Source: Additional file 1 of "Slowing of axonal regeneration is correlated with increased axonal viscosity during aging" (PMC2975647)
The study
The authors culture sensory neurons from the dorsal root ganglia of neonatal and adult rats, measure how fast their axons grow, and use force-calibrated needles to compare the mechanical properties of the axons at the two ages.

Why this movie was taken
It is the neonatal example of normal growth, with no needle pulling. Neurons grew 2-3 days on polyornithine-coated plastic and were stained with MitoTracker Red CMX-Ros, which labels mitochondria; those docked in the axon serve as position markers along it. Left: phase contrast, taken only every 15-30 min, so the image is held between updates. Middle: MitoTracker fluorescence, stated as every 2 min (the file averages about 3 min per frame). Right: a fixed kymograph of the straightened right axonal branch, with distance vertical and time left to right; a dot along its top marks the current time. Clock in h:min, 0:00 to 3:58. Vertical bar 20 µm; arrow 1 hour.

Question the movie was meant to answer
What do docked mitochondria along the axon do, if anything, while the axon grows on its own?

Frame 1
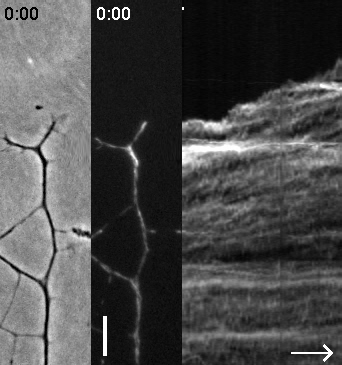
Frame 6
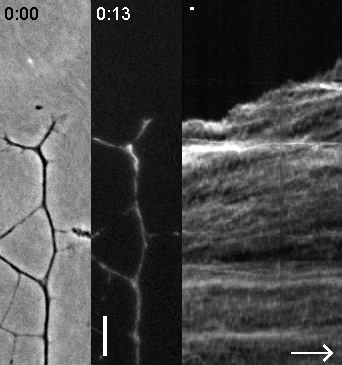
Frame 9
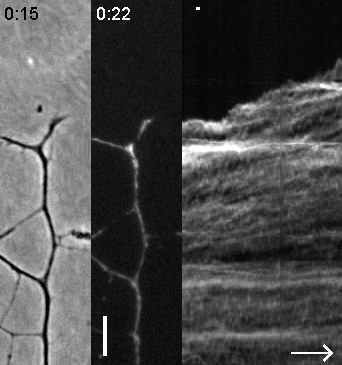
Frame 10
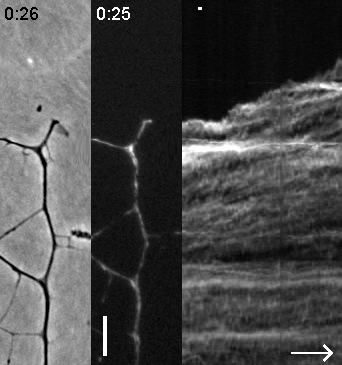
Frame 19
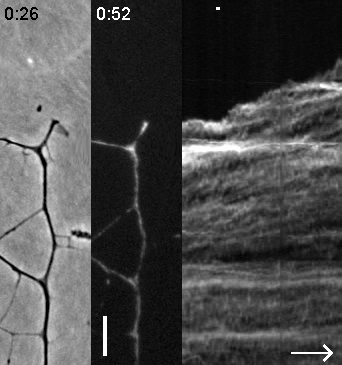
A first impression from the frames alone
Docked mitochondrial patches drift tipward during unaided growth, faster near the growing end than far back. Seen: mitochondrial patches in the outer trunk move about 6 µm per hour in the first hour. A patch in the right branch moves about 4 µm between 2:49 and 3:19, and kymograph streaks tilt forward toward the tip while most bands far back stay nearly level. Inference: the shaft stretches more toward its end, because pure tip assembly would leave the patches still. Slow drift of docked mitochondria is known in other neurons, so the value lies in seeing it in an unpulled neonatal sensory axon with a spatial gradient.

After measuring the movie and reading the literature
Mitochondria creep tipward in a growing young axon
In one unpulled newborn-rat sensory axon, the mitochondrial patches in the outer shaft creep toward the tip at about 4 micrometres per hour while those farther back move about 1, which is the result the movie was published to show.

A growing axon can lengthen by adding material at its tip, leaving the shaft still, or by drawing the shaft forward. Mitochondria docked in the shaft can tell the two apart. What cannot be tested here comes first: no microtubules are marked, no motors are blocked and no non-growing axon was filmed, so the cause of any drift is inferred.

The observation holds in the one neonatal axon filmed. In the outer trunk 15 of 16 kymograph windows drift tipward and 13 of 16 exceed 2 µm/h, median 3.6. Behind the lower collateral 3 of 20 exceed 2 µm/h, 5 of 20 point backward, median 1.25. A kymograph rebuilt from the fluorescence panel agrees, with 13 of 16 against 1 of 16. Debris does not drift, and the flattening of the bowed trunk changes its length by only about 1 µm. The early trunk rate is 5-7 µm/h and later falls to 2-3.4.

Several measurements cut against a simple gradient. The fork strip is slower than the trunk behind it, the right branch did not drift tipward in the first hour, and the quoted branch patch moved 2.2 µm rather than 4. The adult movie leans the same way (9 of 12 against 11 of 27), but its shuffled control is biased, so it is not a firm repeat.

None of this is new. Figure 2 shows this axon and its kymograph and plots speed against distance for both ages, and the text concludes that elongation is coupled with stretching. The same pattern is known in chick sensory and Drosophila neurons, and in chick it follows the microtubules.

Forward flow of the inner framework is the likeliest cause. Stretching of the whole shaft is not what is seen: the fork moved 0.06 µm/h and the lower collateral 0.54, so the outline between them did not lengthen. For the first two hours mitochondria passed the upper collateral junction at 5-6 µm/h (2 of 4 time blocks) while that junction did not advance. Reviews of chick work report branch points moving with mitochondria. But the outer marks were mixed: of seven, three fixed, one creeping, one sliding back and two advancing, and passage through the fork was not shown. Side neurites pinning the outside, or net motor-driven creep of mitochondria, would both serve.

The finding is real, modestly noisy and already published in its own source.

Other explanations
1. Net tipward motor-driven creep of mitochondria on a still cytoskeleton (about 20%). FOR: patches pass the upper collateral junction, which does not advance: 6.25 and 5.0 µm/h in 2 of 4 time blocks (the first two hours), correlation 0.82 and 0.69. AGAINST: neighbours share a slope; chick mitochondria are only slightly faster than microtubules. The deciding test (bleached or speckled microtubules) cannot be run here.

2. Straightening of the bowed trunk mistaken for drift (under 5%). The traced length changes by about 2 px of 209, or 1 µm; the rebuilt kymograph agrees.

3. Stage drift or straightening artefact (under 3%). Debris and fork stay put; unstraightened Fig 2A shows the fork in place.

4. Pure tip assembly with still mitochondria. Excluded as the sole process for this outer trunk; for the far shaft (median 1.0-1.25 µm/h, 5 of 20 windows rearward) it is not excluded.

5. Unloading of the bright pile-up behind the fork at 0:00 (contributory, about 30%). Trunk speed roughly halves in the second half while the tip keeps advancing.

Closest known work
Nearest: the source itself, PMC2975647 (opened). Same axon, same claim, same gradient, plotted with confidence limits. Nothing in the main finding is left as new.

PMC5544698 (opened): chick sensory axons; docked mitochondria and microtubule speckles move forward together, speed falling behind the growth cone. Differs: species, faster growth, direct microtubule marks.

PMC3823856 (opened): same pattern in Drosophila in vitro and in vivo; cites beads, branch points and docked mitochondria all translocating forward.

PMC6275320 (opened): review reporting that beads and branch points moved like mitochondria (Lamoureux 2010) and microtubules beyond 200 µm are stationary (Miller & Sheetz 2006). Those originals were not found by search and not read.

PMC11524947 (opened): model and review; distal flow, proximal material stationary.

Left over: in this one axon the primary fork does not advance while trunk mitochondria do.

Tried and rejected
- Dynamic-programming tracing of single streaks ran away, with shifts of -52 to +43 µm. Discarded.
- Radon velocities over about 65 min were no more peaked than shuffled data in several zones. Not used.
- Subtracting each row's mean before correlating gave correlations near 0, probably because my filter then divided by a near-zero mean. Not used.
- The bottom collateral template moved 1.5 µm/h tipward. It may be the side neurite swinging, but it counts against a wholly fixed outline.
- The patch above the fork advanced about 6.6 px to frame 64, then the centroid jumped back. Not used.
- My earlier wording that contents flow past fixed landmarks in general, including the fork, was too wide and is withdrawn; it holds only for the upper junction in the first two hours.

